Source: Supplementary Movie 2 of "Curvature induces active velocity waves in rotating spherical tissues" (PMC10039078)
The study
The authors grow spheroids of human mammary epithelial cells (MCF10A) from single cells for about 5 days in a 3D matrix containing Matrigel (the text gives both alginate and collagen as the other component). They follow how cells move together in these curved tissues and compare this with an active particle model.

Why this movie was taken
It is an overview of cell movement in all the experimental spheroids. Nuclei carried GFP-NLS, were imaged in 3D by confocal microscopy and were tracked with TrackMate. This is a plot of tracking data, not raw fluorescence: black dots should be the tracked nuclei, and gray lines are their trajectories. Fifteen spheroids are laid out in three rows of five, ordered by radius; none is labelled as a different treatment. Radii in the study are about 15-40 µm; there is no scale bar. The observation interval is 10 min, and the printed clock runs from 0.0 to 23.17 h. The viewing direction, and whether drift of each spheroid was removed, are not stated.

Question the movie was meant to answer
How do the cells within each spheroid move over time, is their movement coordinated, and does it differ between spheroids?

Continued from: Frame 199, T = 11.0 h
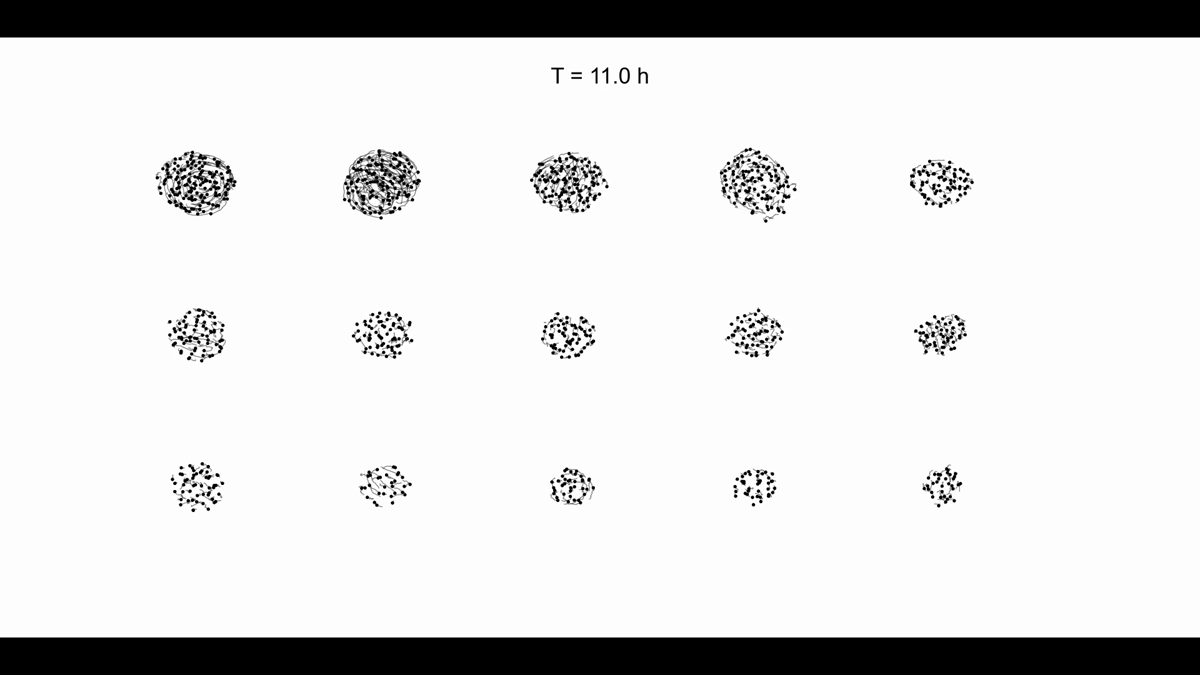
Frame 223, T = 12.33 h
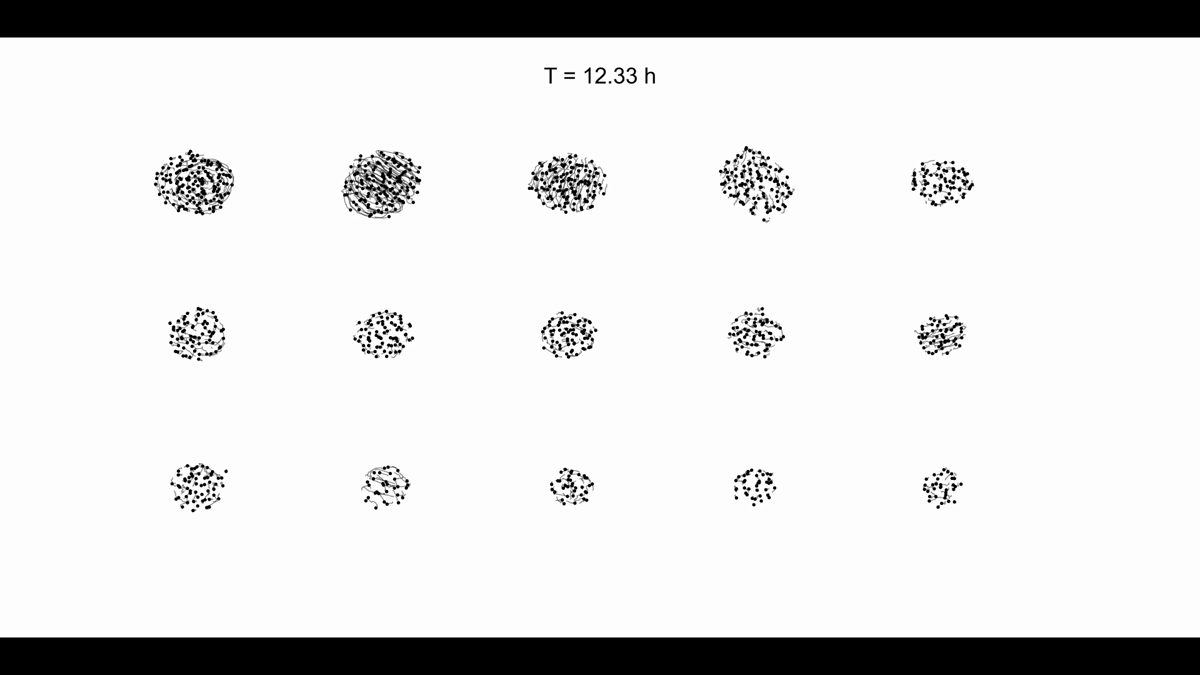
The largest spheroid's cells are losing the shared circulation they had held for about eleven hours. Arcs survive along one flank, still counter-clockwise, while the opposite flank has almost stopped turning. Across the tissue, cells now move at little more than half their peak speed, and the once-rounder outline has flattened. Tilt alone should replace rings with long paths across the interior, as cells on the front and back faces cross the view. None appear, so slowing and a patchy loss of polarity alignment are likelier. I overstated earlier that tilt could hide rotation: it changes the path pattern but should not erase it.

The second-largest shows that contrast. Its off-centre hub gives way to long, nearly parallel slanted paths, so its cells keep moving together while the axis probably turns further into the image plane. The third-largest, after slowing near 10 h, also leaves steep, parallel paths from about 11.7 h, so its cells resume shared motion about a different axis.

Small tissues stay active: the second spheroid of the bottom row keeps its directed paths, and the last of the middle row gains aligned ones by 12.33 h. Persistence therefore does not simply follow size.

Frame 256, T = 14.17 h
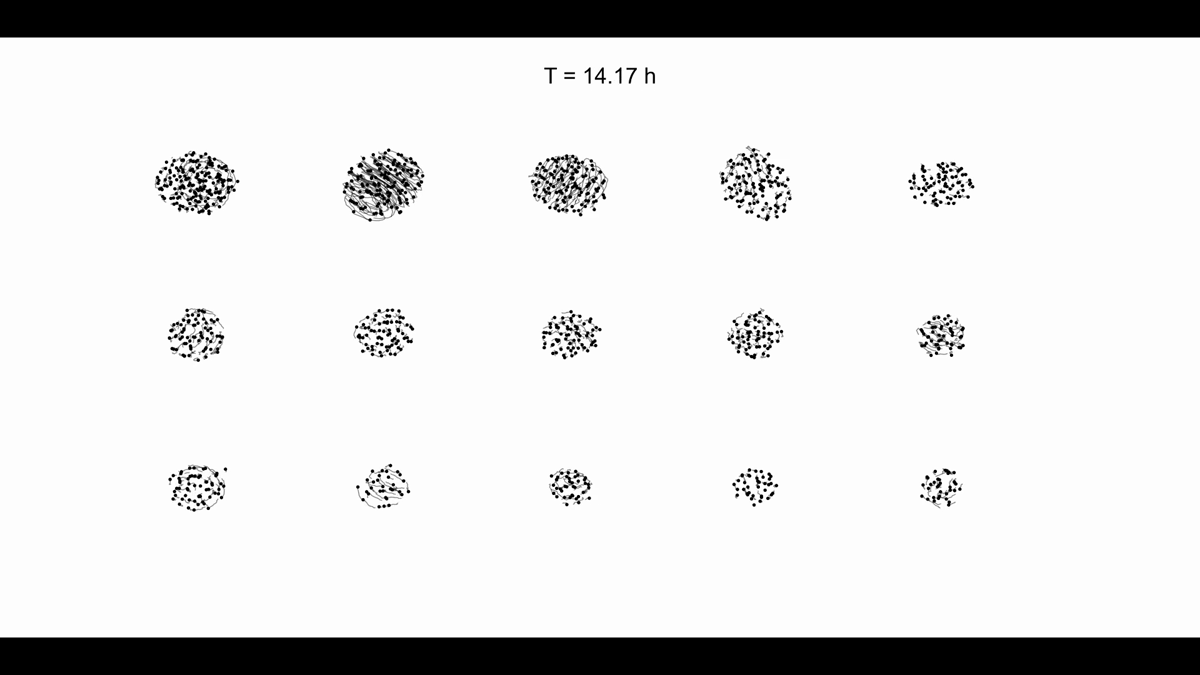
The largest spheroid's cells keep only a remnant of their circulation: arcs persist along one flank, still counter-clockwise, while the rest of the tissue leaves short paths. The turn over the whole tissue is down to about 5-8° per hour, and neither full rings nor long crossing paths return, which favours slowing and patchy alignment over tilt. The nuclei themselves move less between successive images, so broken tracks cannot explain it. The second-largest keeps moving together, its slanted paths becoming more uniformly parallel by 13.8-14.2 h, as expected if the rotation axis now lies near the image plane.

The third-largest speeds up again, its interior paths slanting and joined by marginal arcs. These run clockwise, opposite to its first ten hours, so after slowing its cells realigned the other way round.

The fourth spheroid of the middle row also turns against its earlier sense, now counter-clockwise. In the second spheroid of the bottom row, directed paths give way to clockwise arcs along the lower margin, suggesting that axis drift also occurs in small tissues. Its first neighbour gains clockwise marginal arcs late in the interval, so coordination may be emerging there.

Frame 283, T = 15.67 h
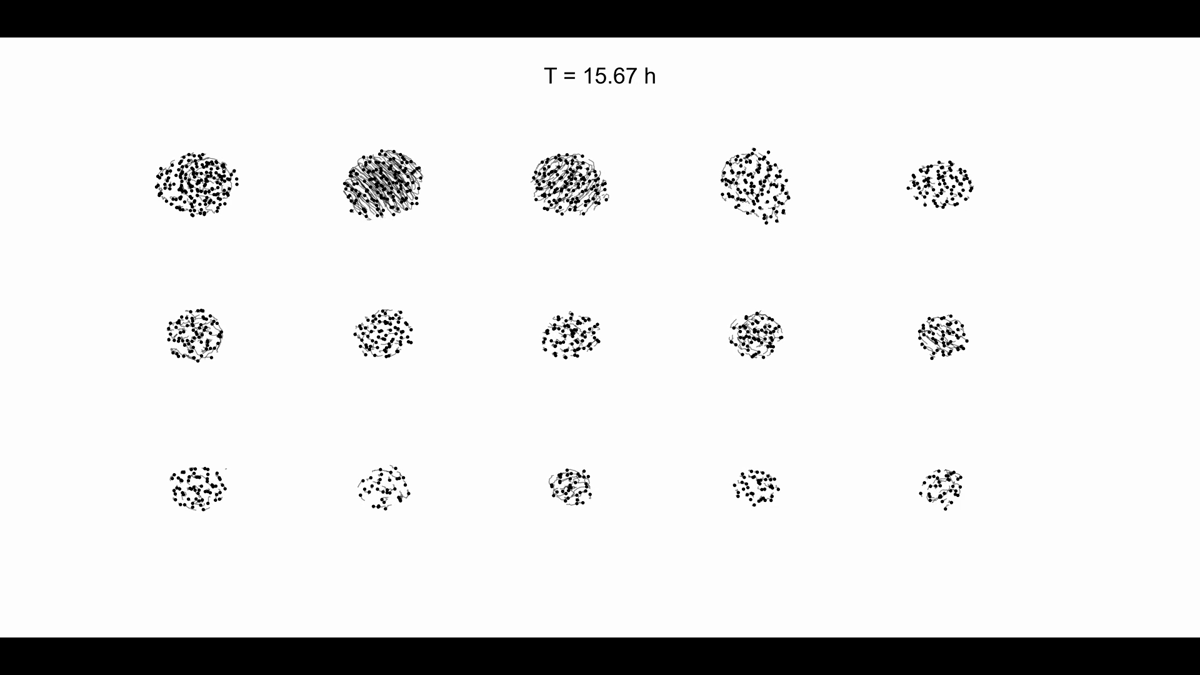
The second-largest spheroid's cells keep rotating together, and their axis probably now lies close to the image plane: the curved arcs along its lower margin disappear by about 15 h, leaving straighter, nearly parallel paths across the whole tissue. The third-largest also sustains its resumed motion, so its restart was more than a brief fluctuation. Interior paths are joined by clockwise arcs along part of the margin, consistent with an oblique axis.

The largest spheroid's last arcs, on one flank, fade after about 15 h, and its cells now move at well under half their peak speed. Crowding alone is unlikely to explain this, because two similarly crowded tissues keep moving.

In the fourth spheroid of the middle row, the counter-clockwise arcs of 14 h give way by 15.67 h to straighter paths across the interior, with no loss of speed, so its axis is probably tilting into the image plane. In the bottom row, the first spheroid loses its marginal arcs without gaining long crossing paths, which favours slowing or lost alignment. The second keeps circulating clockwise but more slowly, so its trails look short although its cells still share a direction.

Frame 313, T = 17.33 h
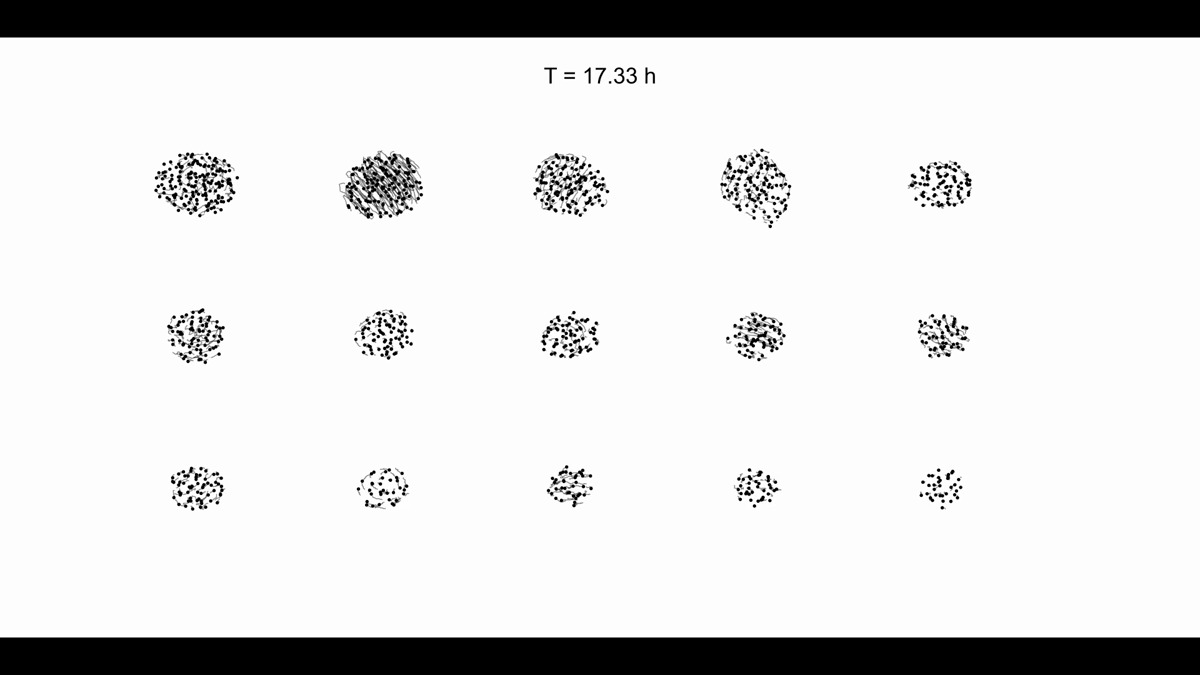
The second-largest spheroid's cells keep rotating together about an axis near the image plane. Their slanted paths stay long and nearly parallel, and by 16.5-17.3 h several hook back at the margin. Roughly 40% of its nuclei travel one way along these paths and 35% the other, while the tissue's centre hardly moves. That is what front and back faces moving oppositely would draw, with nuclei passing over the edge between them.

Smaller tissues are also reorienting. In the fourth spheroid of the middle row and the third of the bottom row, curved marginal tracks become straight paths across the interior by about 16.5 h, and circulation then re-emerges clockwise, opposite to its sense at 14 h. An axis swinging through the image plane predicts exactly this.

The third-largest briefly shows more marginal arcs near 16.5 h, then its cells slow by about a third and lose visible order. The largest leaves only short paths, with almost no net circulation since about 16 h. The second spheroid of the bottom row still circulates clockwise around its margin, slowly but steadily.

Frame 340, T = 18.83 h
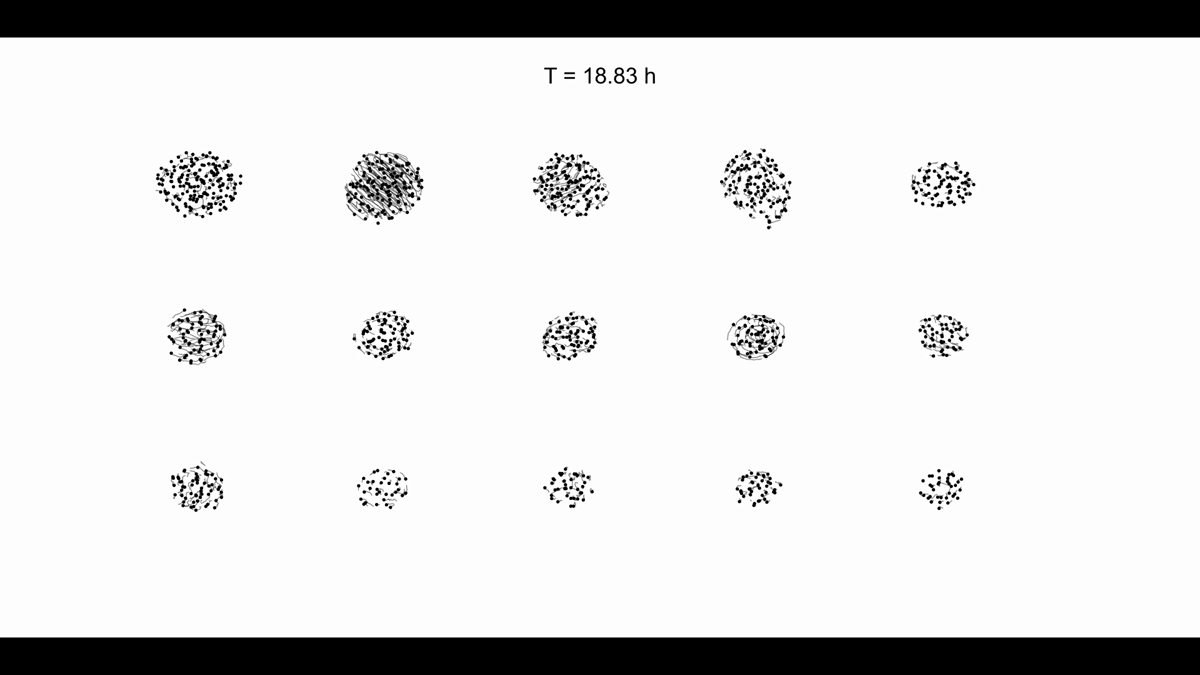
The cells of the first spheroid in the middle row are moving together again. From about 17.5 h, their short tracks lengthen into nearly parallel paths across the tissue, and by 18.8 h these bow along the margin with a clockwise turn while the outline stays in place. Its earlier paths were more slanted, so the cells have probably realigned about a different axis.

In the fourth spheroid of that row, straight interior paths give way to arcs ringing the margin by 18.8 h, clockwise at over 20° per hour. At 14 h it turned counter-clockwise. Motion stayed visible and grew faster throughout, so its axis has probably passed right through the image plane and out the other side: the apparent reversal came from reorientation, not from a stop and restart. The second-largest keeps its long parallel paths, so its cells sustain both rotation and axis.

Paths shorten in the last spheroid of the middle row and the second and third of the bottom row, suggesting slowing or weaker alignment, while the first of the bottom row gains somewhat longer ones. The largest shows no ordered motion, about three hours after its last arcs faded.

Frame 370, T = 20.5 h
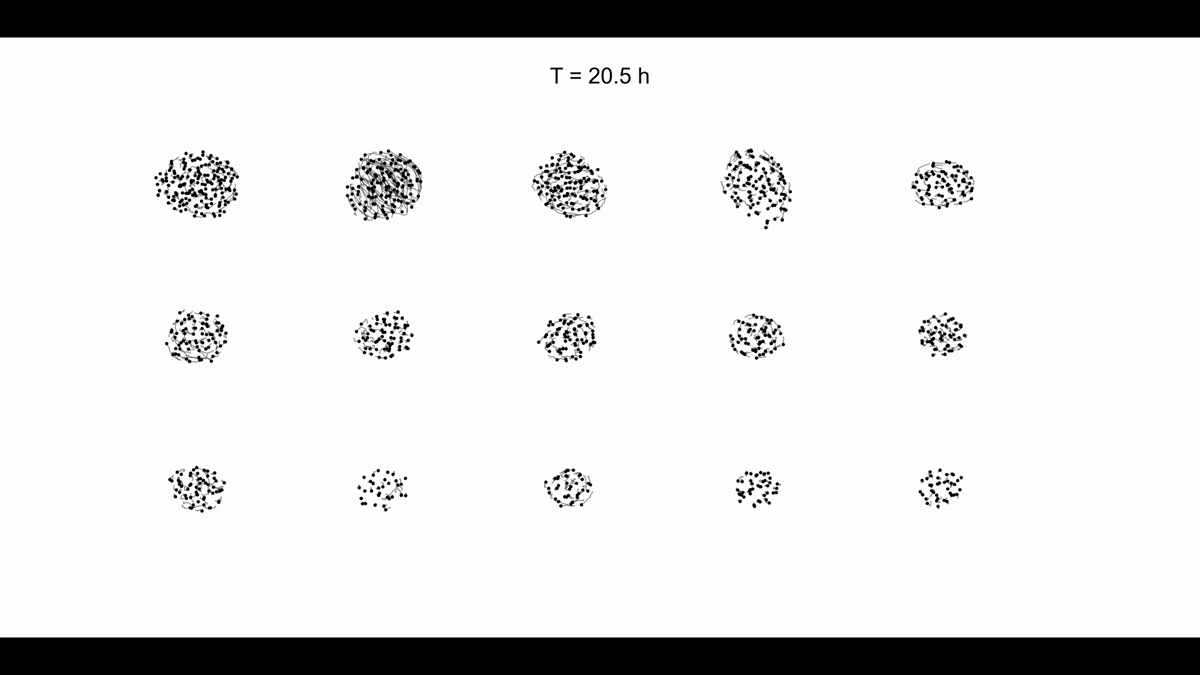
The second-largest spheroid's cells keep rotating, but the axis they had held near the image plane since about 14 h is shifting again. Their long slanted paths persist to about 19.8 h, then steepen and curve into counter-clockwise arcs along the margin by 20.5 h. Motion stays visible throughout, so the axis is probably tilting partly toward the viewer, without a stop.

The first spheroid of the middle row makes a similar turn: its parallel paths bend into clockwise marginal loops by about 19.2-19.5 h. Those loops then shorten as its net circulation falls to about zero, and the cells of the fourth in that row slow to less than half their speed.

Other tissues gain order. In the third spheroid of the bottom row, short tracks become clockwise paths around the margin from about 19 h, so a few dozen cells can regain a shared direction within an hour or so. The fifth-largest also draws marginal arcs by 20.5 h, and the third-largest's interior paths give way to some. The largest shows a weak recovery after about 19.5 h: its nuclei turn clockwise, opposite to their first rotation, at only about 7° per hour, mainly along one flank.

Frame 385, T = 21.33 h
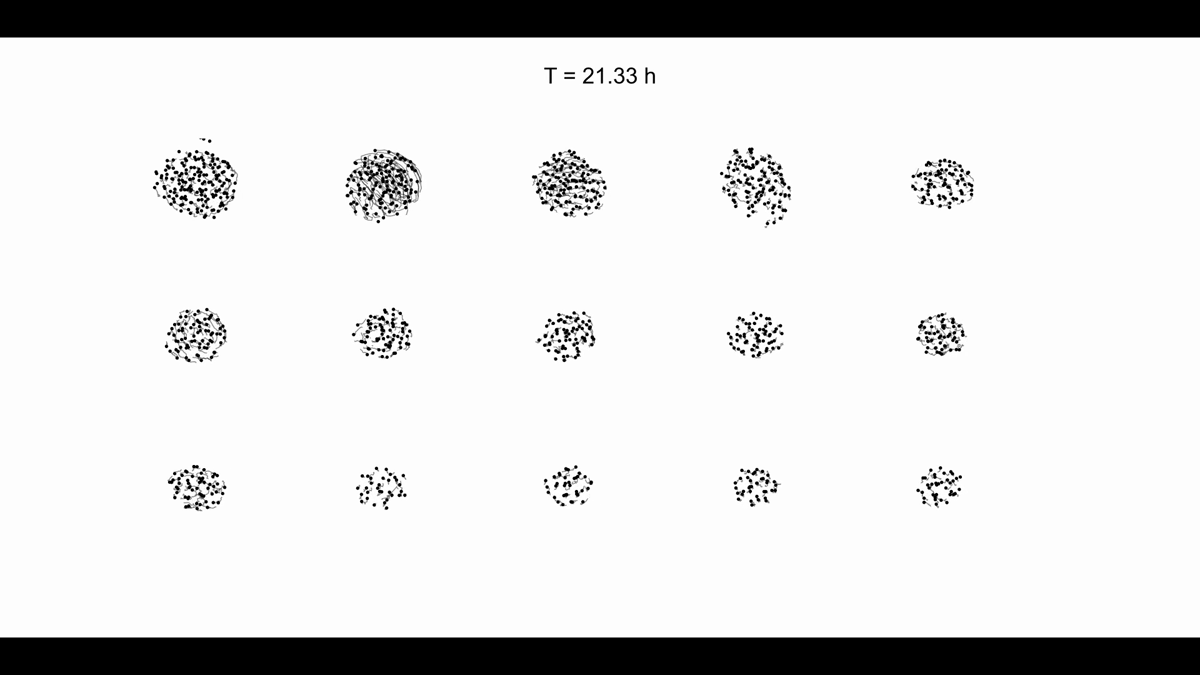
The second-largest spheroid's cells are still rotating, and their axis continues the turn toward the viewer that began near 20 h. Their slanted paths become increasingly nested arcs, most clearly along one flank by 21.3 h, with no loss of speed on the way. This tissue can therefore redirect its rotation without first stopping.

The first spheroid of the middle row reverses: its net circulation, clockwise until about 20 h, is now counter-clockwise at roughly 13° per hour. The second of that row gains curved paths on one side and a slow turn in the same sense. In other tissues shared motion fades. The marginal arcs of the third spheroid in the bottom row shorten by about 21 h, and those of the fifth-largest and the fourth in the middle row also shorten, which favours slowing or lost alignment.

The largest spheroid's weak clockwise circulation persists along its flank but is not strengthening. From about 20.8 h, isolated spots appear beyond its margin. Without a path leading out of the tissue, they could be false detections or neighbouring objects as easily as escaping cells, so they do not establish invasion.

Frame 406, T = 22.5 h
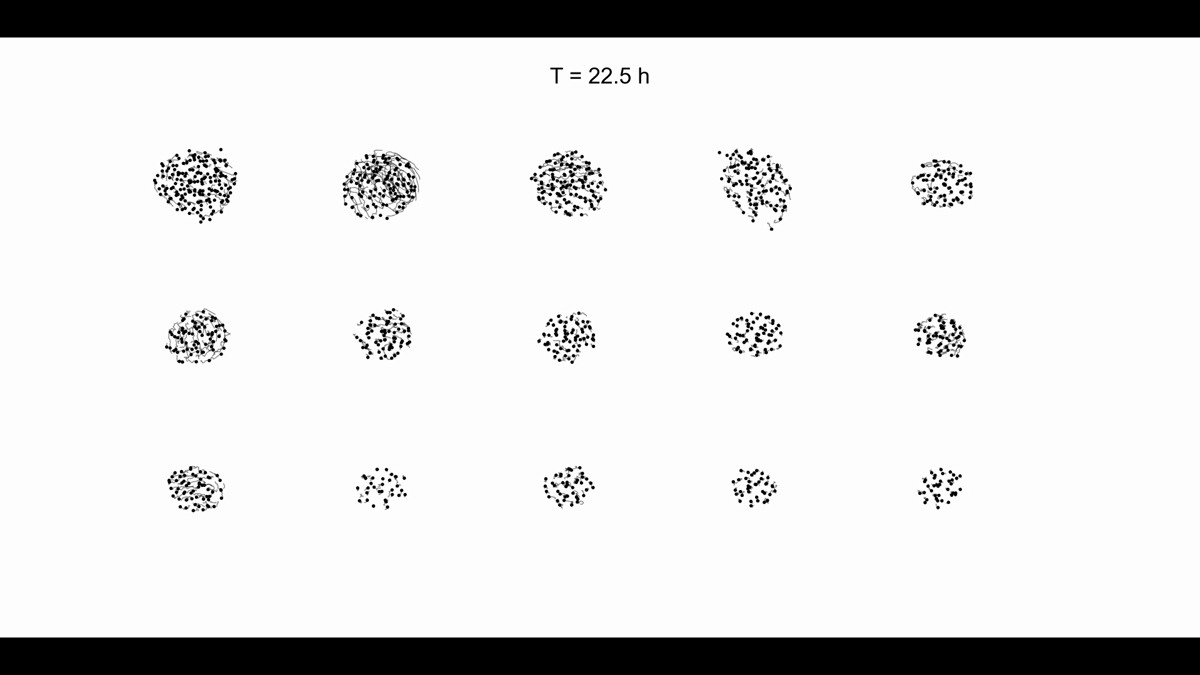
The cells of two mid-sized and smaller spheroids are regaining shared motion. In the first of the middle row, paths lengthen from about 21.5-22 h into arcs around the margin, which run counter-clockwise, opposite to those of 18-19 h, so its cells have reversed their circulation in this view and kept the new sense. The first of the bottom row gains long curved paths across its interior and along its margin by 22.5 h, its clearest coordination so far, probably rotation about an oblique axis.

The second-largest spheroid's cells keep rotating, combining arcs along one flank with slanted paths elsewhere, so their axis remains oblique. The third-largest's paths shorten again, suggesting slowing or weaker alignment.

The largest loses its weak clockwise circulation by about 22 h. Beyond its margin, the spots grow to a small cluster near 21.8 h, then vanish by about 22.3 h except for one close to the tissue. Such sudden change without paths fits detection errors or passing objects better than escaping cells. The fourth-largest has become more elongated, with nuclei at opposite ends, while a counter-clockwise circulation builds along its flanks. Two or three detections at its tips cannot establish invasion.

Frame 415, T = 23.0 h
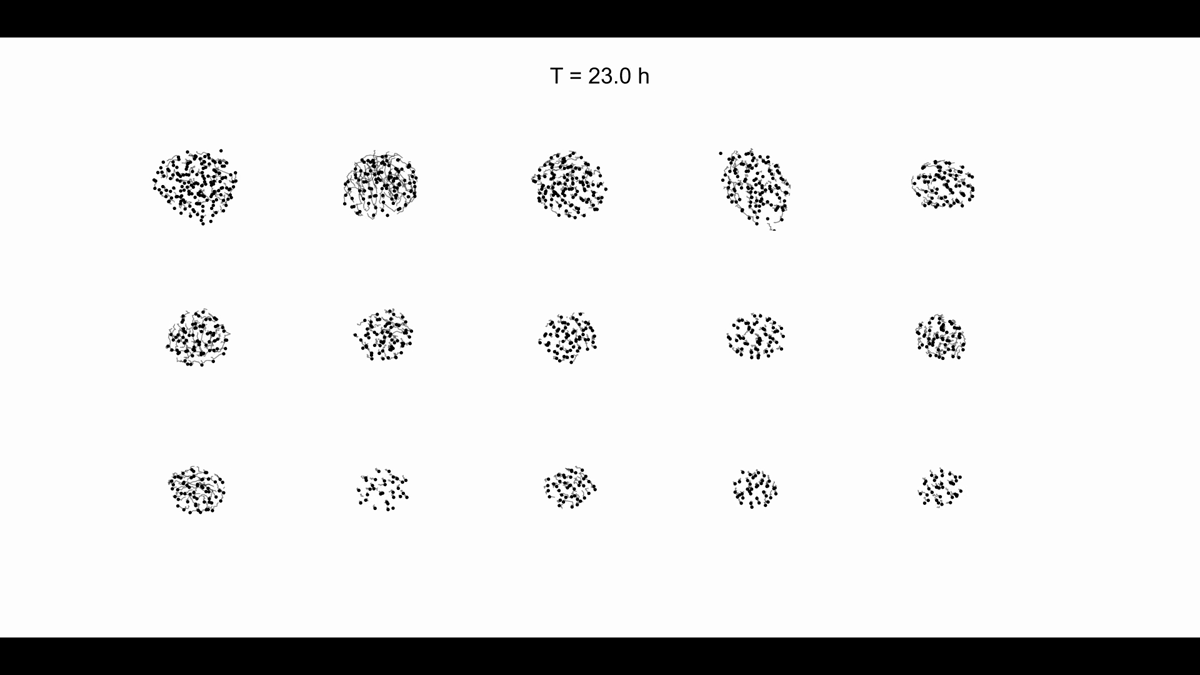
The second-largest spheroid's cells keep rotating as the recording nears its end, but more slowly, and their axis is moving again. The long arcs along one flank shorten between 22.5 and 23.0 h, while steep, roughly parallel paths extend across the lower half of the tissue. Cell speed is about a third below that at 21 h, and the counter-clockwise turn has nearly vanished from view, so the axis has probably swung back toward the image plane as the cells slowed. The paths are steeper than the earlier slanted ones, so its orientation within that plane seems to differ too. This looks like continued wandering of the axis, not a settled return toward the viewer.

In the first spheroids of the middle and bottom rows, paths shorten somewhat but remain curved, so the shared motion they regained has not stopped. The largest spheroid's cells show no net circulation. Those of the fourth-largest now turn counter-clockwise along both long flanks, opposite to their clockwise loop near 10 h, so an elongated tissue can still circulate. A nucleus at its tip leaves only a short, hooked path, which does not establish invasion.

